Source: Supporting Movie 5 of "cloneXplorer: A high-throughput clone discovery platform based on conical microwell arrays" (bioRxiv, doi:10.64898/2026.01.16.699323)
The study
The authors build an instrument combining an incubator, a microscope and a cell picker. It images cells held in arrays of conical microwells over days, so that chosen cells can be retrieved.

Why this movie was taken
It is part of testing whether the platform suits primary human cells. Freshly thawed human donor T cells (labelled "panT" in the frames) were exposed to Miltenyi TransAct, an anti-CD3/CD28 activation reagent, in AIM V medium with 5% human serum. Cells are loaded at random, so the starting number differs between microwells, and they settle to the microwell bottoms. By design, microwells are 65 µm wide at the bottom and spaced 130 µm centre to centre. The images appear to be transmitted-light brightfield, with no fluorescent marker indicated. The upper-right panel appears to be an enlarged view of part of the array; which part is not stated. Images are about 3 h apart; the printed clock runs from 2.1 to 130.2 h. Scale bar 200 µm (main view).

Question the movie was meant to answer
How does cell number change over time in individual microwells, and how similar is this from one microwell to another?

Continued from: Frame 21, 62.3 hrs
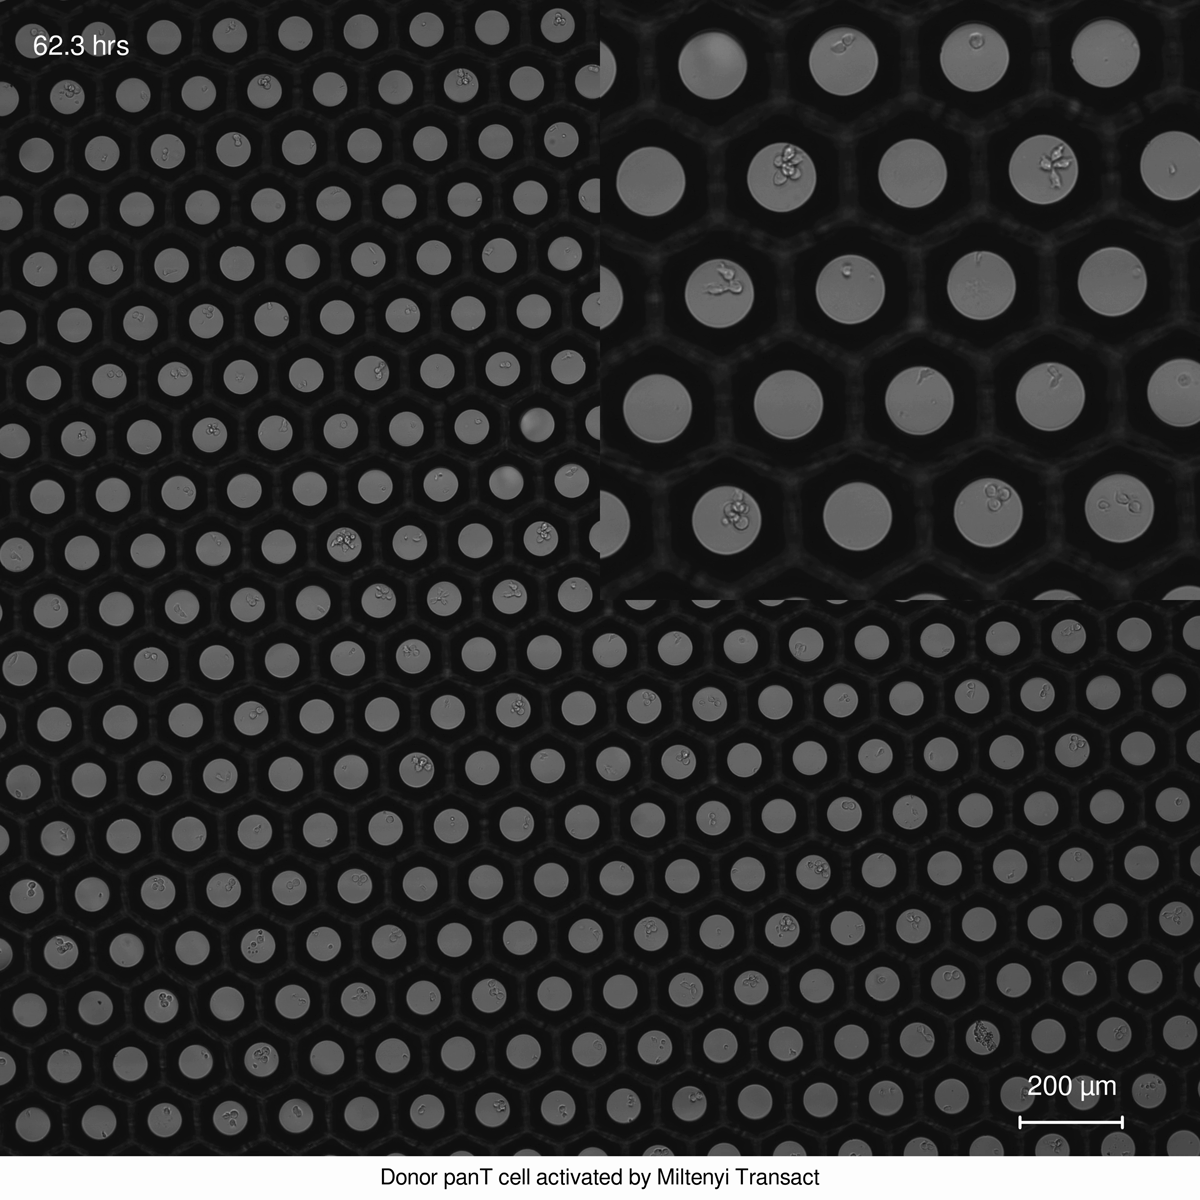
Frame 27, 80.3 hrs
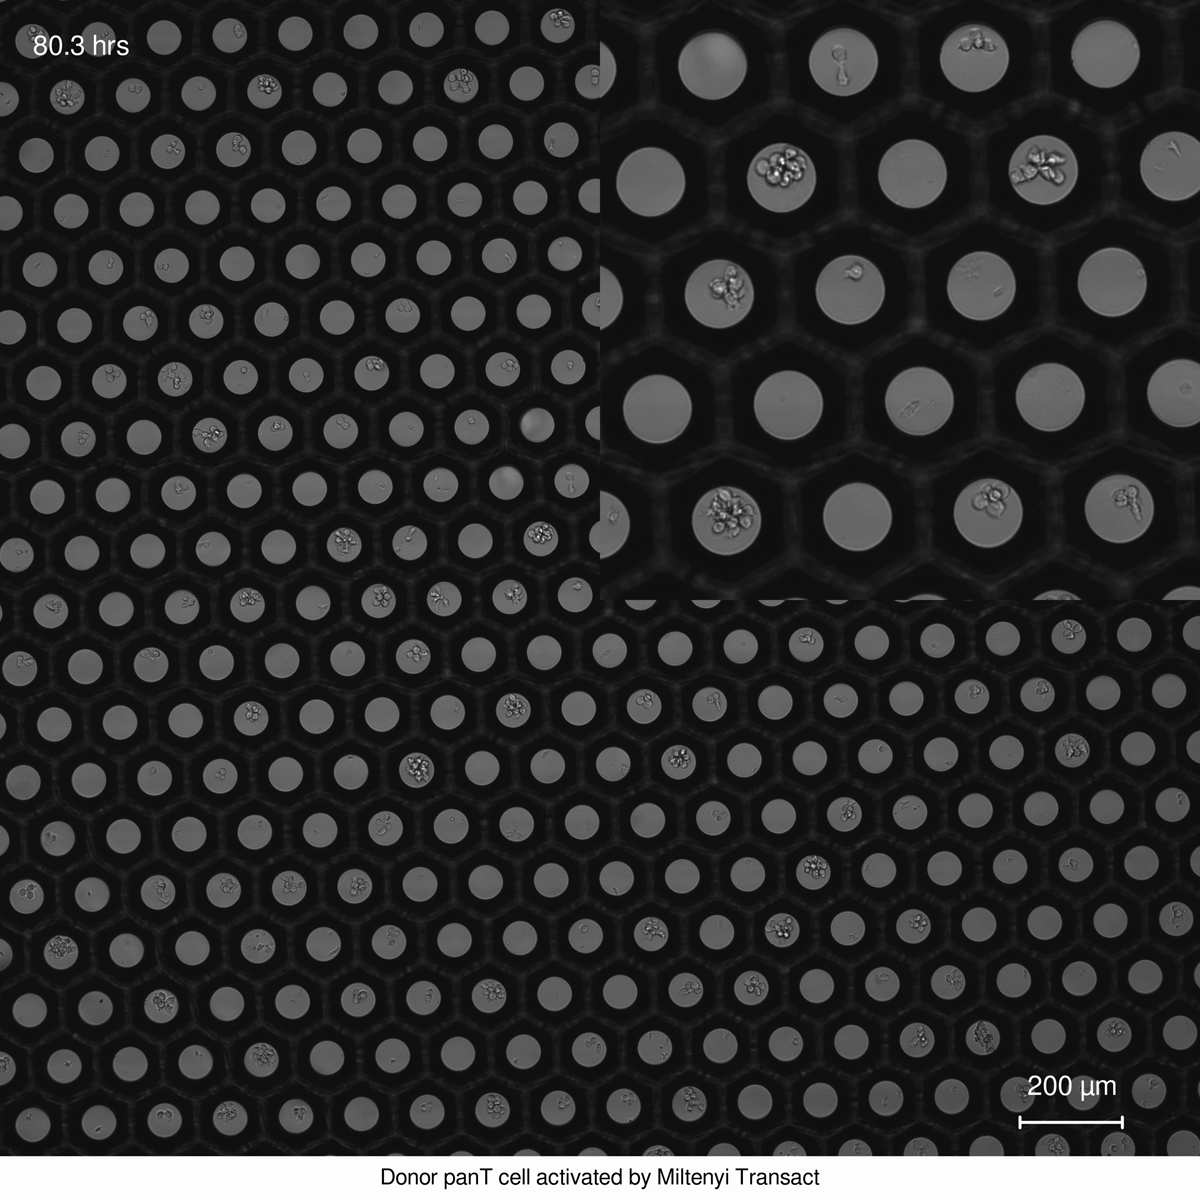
The responding T cells are still in clonal expansion, and differences between wells are widening. In the enlarged wells, two families of about six each reach roughly ten to twelve. The family founded by one cell remains four until 68.3 h as a loose, stretched-out group, gathers as five or six rounded cells by 71.3 h, then numbers about seven by 74.3 h and eight by 80.3 h. Its members thus begin the next division 6–12 h after the last, but finish over several hours, so the initial synchrony is being lost. Overlap may hide some cells now.

Some responders start late: a cell that was single at 62.3 h is two by 65.3 h and three or four by 80.3 h, so not all the lone cells were non-responders. Two other lone cells enlarge during this interval while still single, as if preparing to divide, whereas a third stays small. Another lone cell rounds up among small dark fragments at 68.3 h, fades and is nearly gone by 80.3 h, probably dying. Families remain in touching clusters that keep rearranging, perhaps sharing IL-2, so founder number, time of cell-cycle entry and survival probably all shape well-to-well differences.

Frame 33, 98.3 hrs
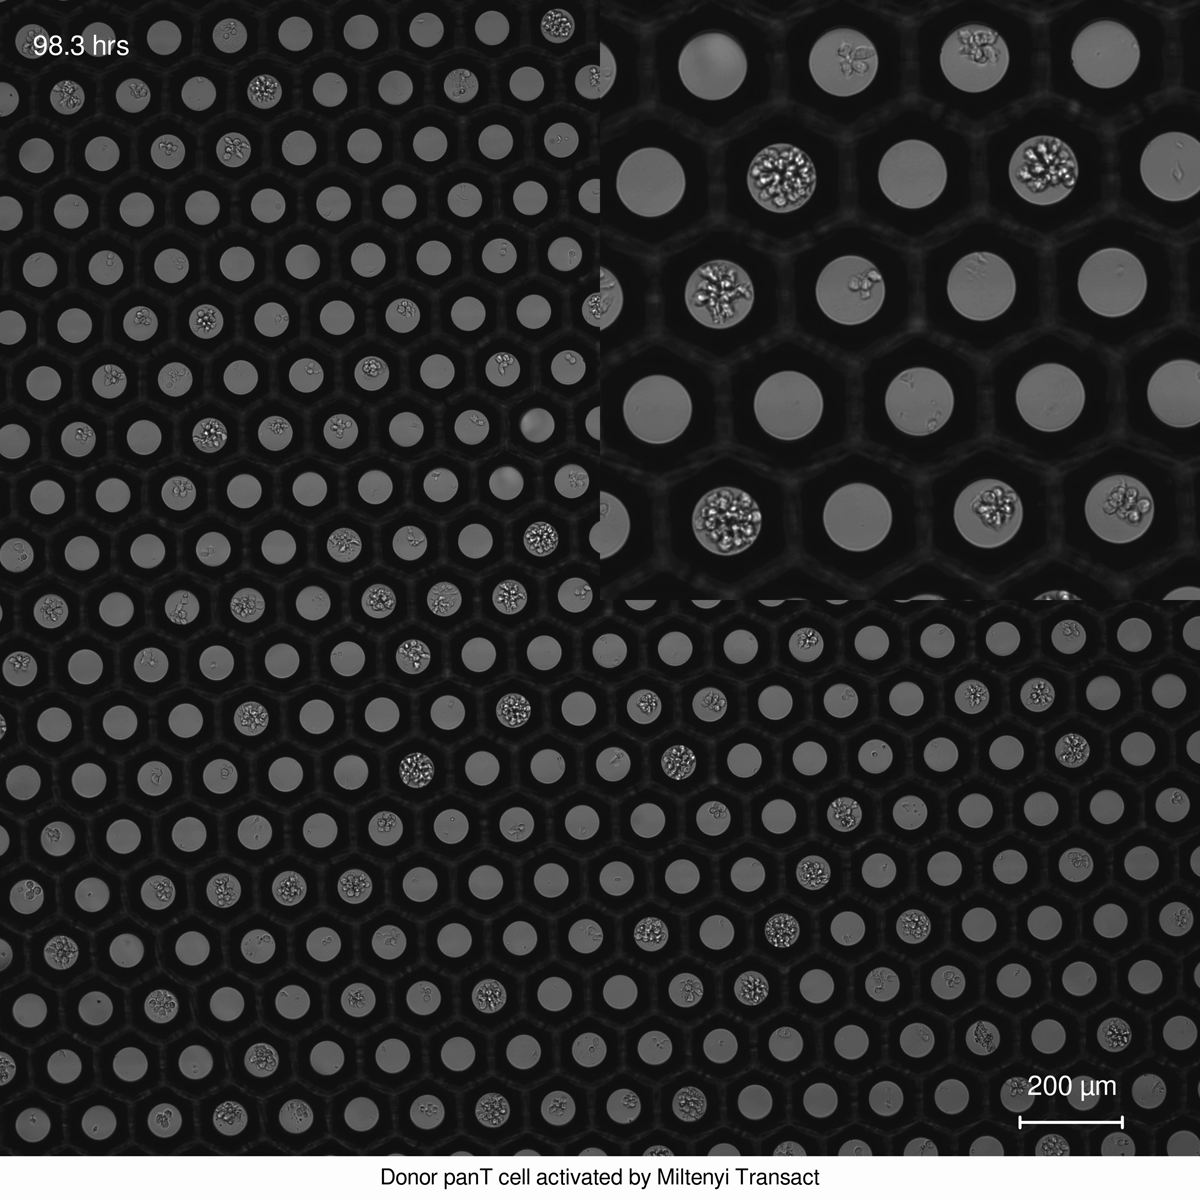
The responding T cells are still cycling, and the larger families in the enlarged wells complete about one more doubling in 18 h. Two families of ten to twelve reach roughly 20–25, and a third goes from about eight to perhaps fifteen or more. A smaller one nearby grows from about four to eight or more. Families of different sizes are thus expanding at similar net rates. Net doubling near 18 h can coexist with the shorter cycles seen in single families, because laggards and dying cells slow the average. Founder number and the time of first division may therefore explain much of the spread between these wells.

Late recruitment continues. One compact, rounded body becomes two touching cells by 86.3 h, which crawl slightly apart and number three or four by 98.3 h. The lone crawler in the well with fixed specks, still single and elongated at 80.3 h, is clearly two cells by 89.3–92.3 h, so it too has probably divided, about 35 h after the first responders.

The largest families now cover almost their whole well floor, making undercounting likely. Expansion is not always kept. Outside the enlarged view, one family of about ten breaks into small clumps and dark debris between 92.3 and 98.3 h, and another is shedding fragments at 98.3 h. The remnants stay in their wells, so death is likelier than exit.

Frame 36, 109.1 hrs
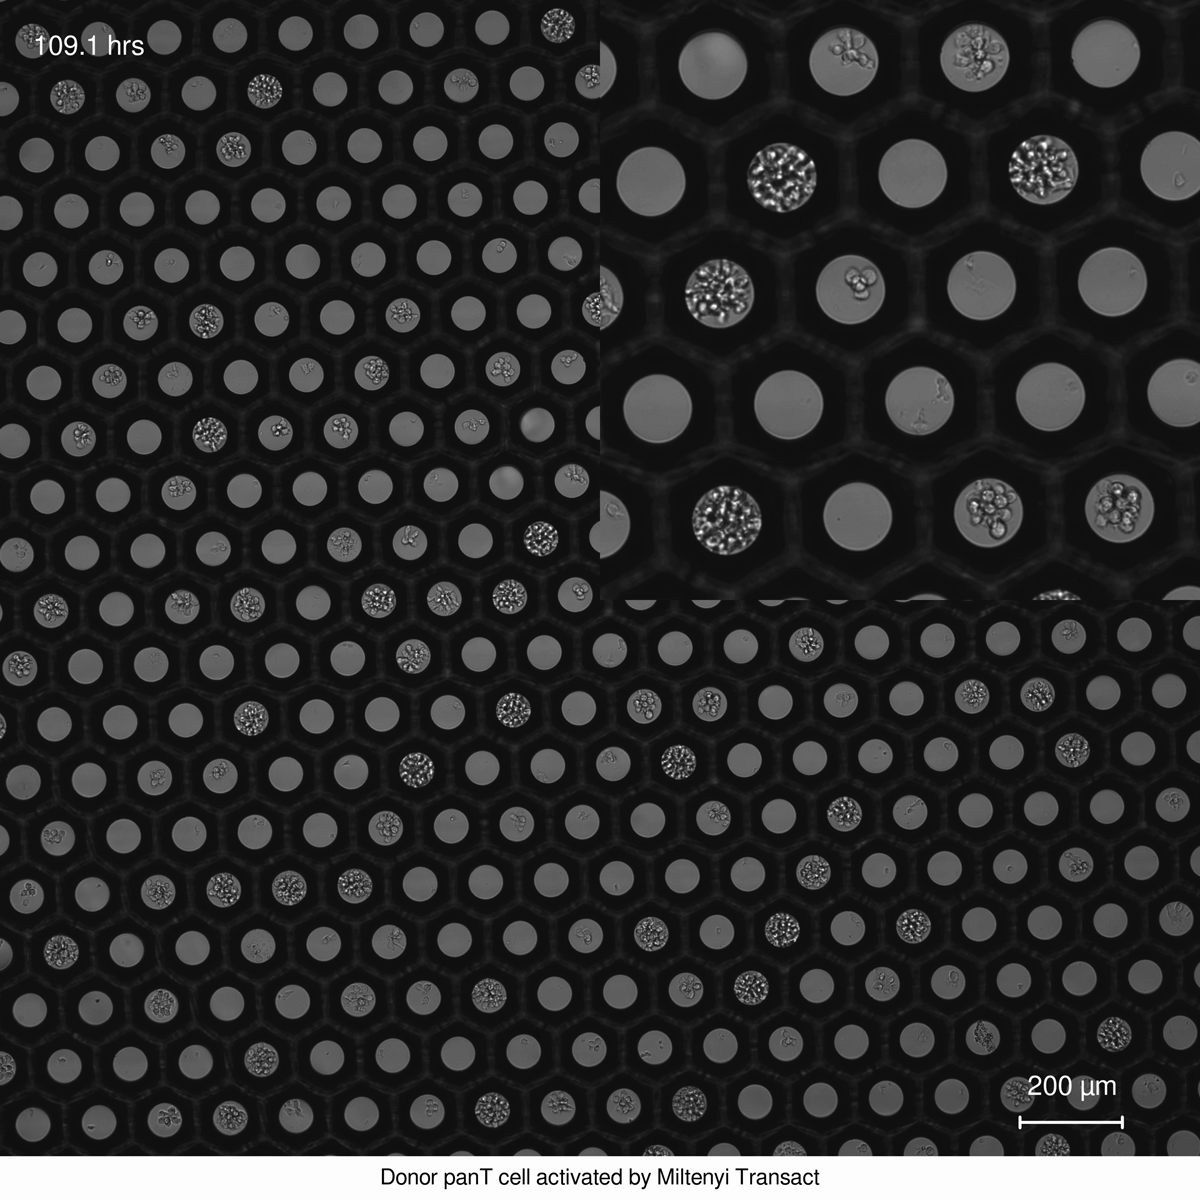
The T cell families are still expanding, but the largest are now limited by space on the well floor. In the enlarged wells, the three biggest fill their last gaps between 98.3 and 106.1 h, and by 109.1 h their cells overlap into dense, strongly refracting masses. Cells are probably stacking up the conical walls, so counts are now minimums and any slowing of division would be hard to see.

The medium families are more informative. One near ten rises to roughly 13–15, plausible for an 18 h doubling over 11 h. In its neighbour, cells crawl outward as irregular shapes at 106.1 h, then many look round by 109.1 h, one about 14 µm across. That cell could be preparing for mitosis, but no division is resolved.

The late-starting group re-clusters as roughly four large cells, so recruitment was delayed rather than absent. The two thin crawlers, probable sisters from the lone founder beside the fixed specks, lie together at 103.1 h, then separate and still number two. Sixteen or more hours after they appeared they have not divided again, so they cycle more slowly than the other families.

Elsewhere the families that were breaking up have reached an end: one is only pale ghosts by 103.1 h, and a very large single survivor in another well collapses between 106.1 and 109.1 h. Death is therefore removing responders while neighbours grow.

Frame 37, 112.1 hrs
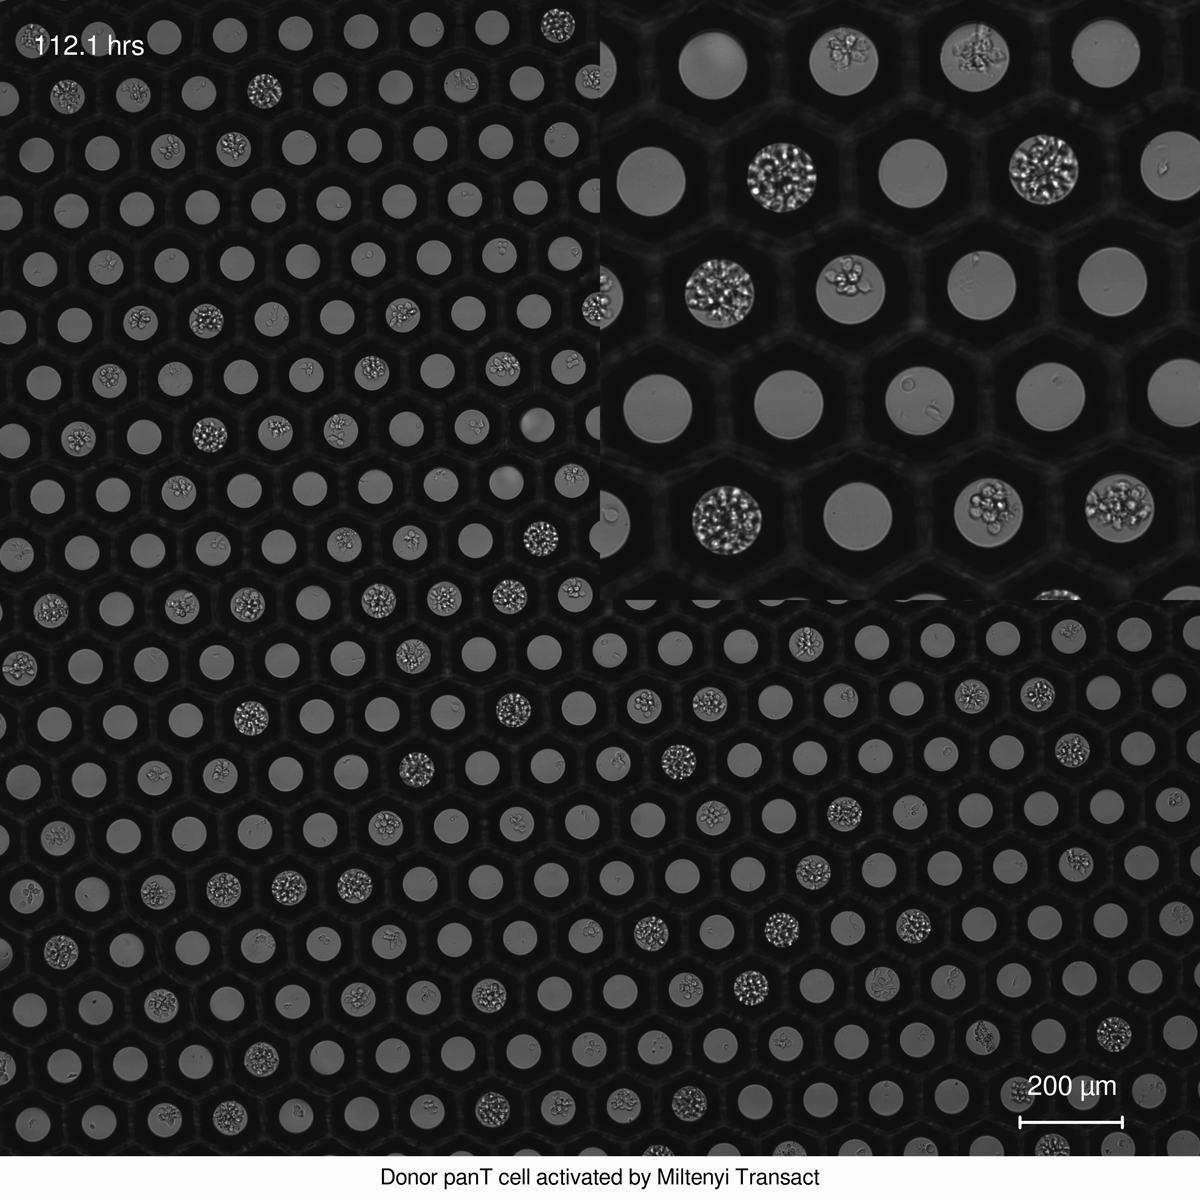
The clearest event is in the late-starting family, which has probably gone through a near-synchronous round of division. Its roughly four large, rounded cells, about 15 µm across at 109.1 h, have become seven or eight smaller cells of about 11–12 µm, several already pointed and spreading outward. More cells of smaller size is what cleavage predicts, whereas simple dispersal would leave size unchanged, although a cell or two could have been hidden in the earlier cluster. In other lymphocyte studies, related cells have similar cycle times, which could explain the synchrony. Going from two cells at 86.3 h to about eight now implies roughly 13 h per doubling, so this late starter is not a slow cycler.

One medium family spreads wider and probably gains cells. Its neighbour, which held the 14 µm cell, re-clusters without a clear gain, so that cell's mitosis remains unproven. The two thin crawlers become more compact, one a pale round cell, but still number two. The packed wells remain full and uncountable.

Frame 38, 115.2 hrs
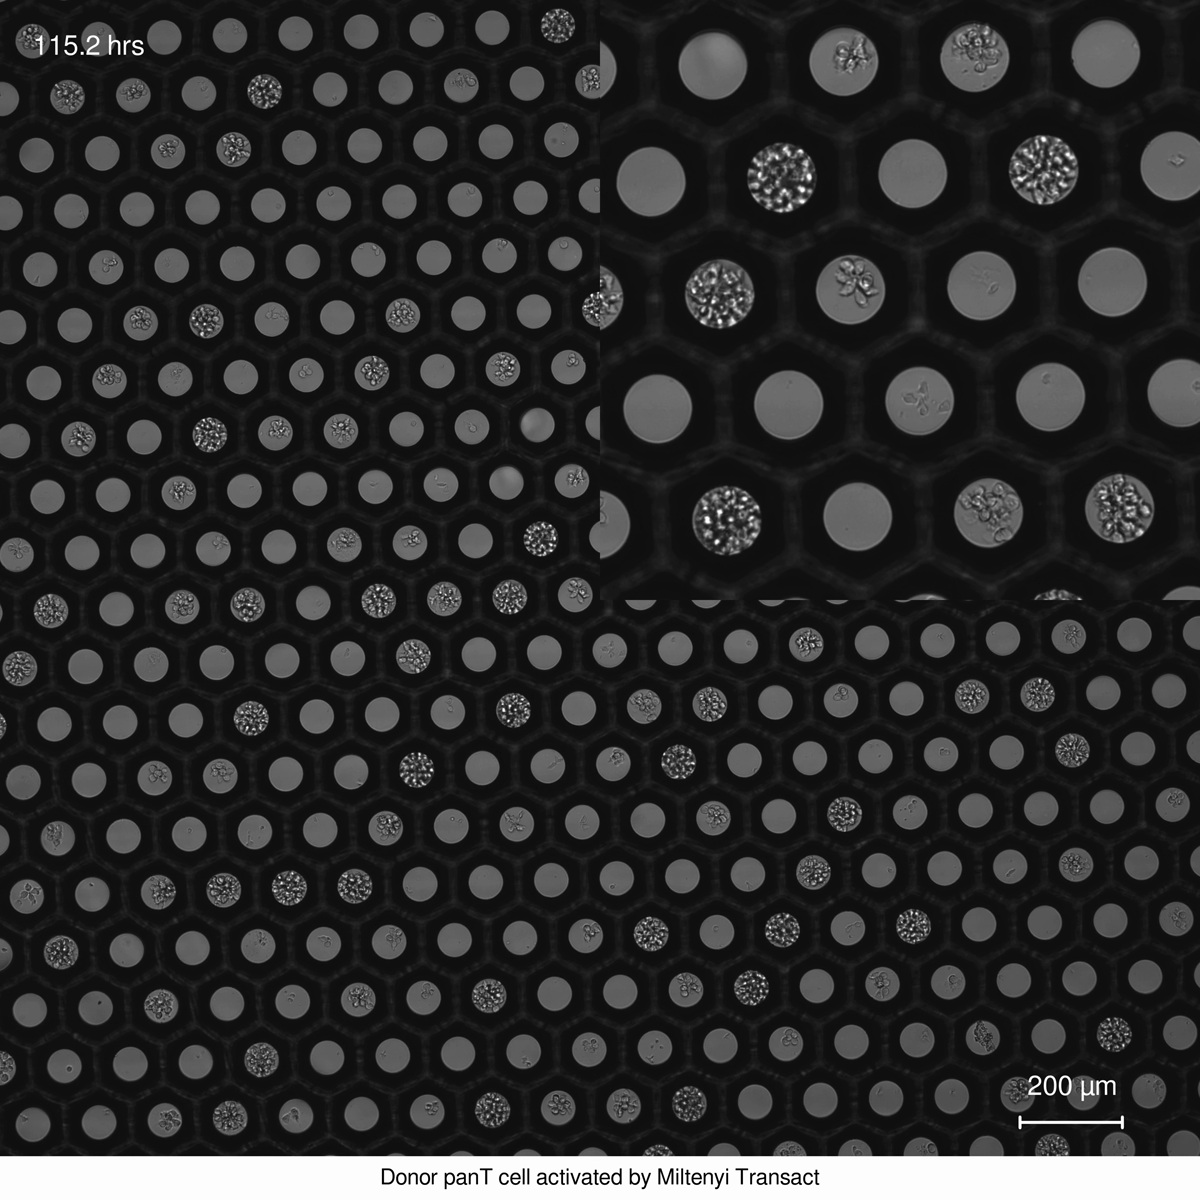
The two thin crawlers have probably now divided: their well holds four cells at 115.2 h, three close together and one apart. The pale cell, rounded and about 14 µm across at 112.1 h, is gone, and smaller, angular cells have appeared, as expected if it was a mitotic cell that divided and re-spread. Four cells means the second crawler, an oval body at 112.1 h, divided too. The pair first appeared between 80.3 and 89.3 h, so their cycle lasted roughly 23–35 h, about twice that of the late-starting family although both lineages began dividing at nearly the same time. A late start and slow cycling are therefore separable, perhaps reflecting weaker signalling or a different subset.

The late-starting family stays near eight, fanning out from a shared centre without clear gain, as expected so soon after division. One medium family covers much more floor and probably gains cells, though spreading contributes. In its neighbour, one long cell of about 17 µm carries a furrow and is probably finishing cytokinesis, but a pale, ghost-like body lies beside the cluster, so gain and loss may be balancing. The small lone cell beside a loose debris raft changes outline but remains single. The packed wells stay uncountable.

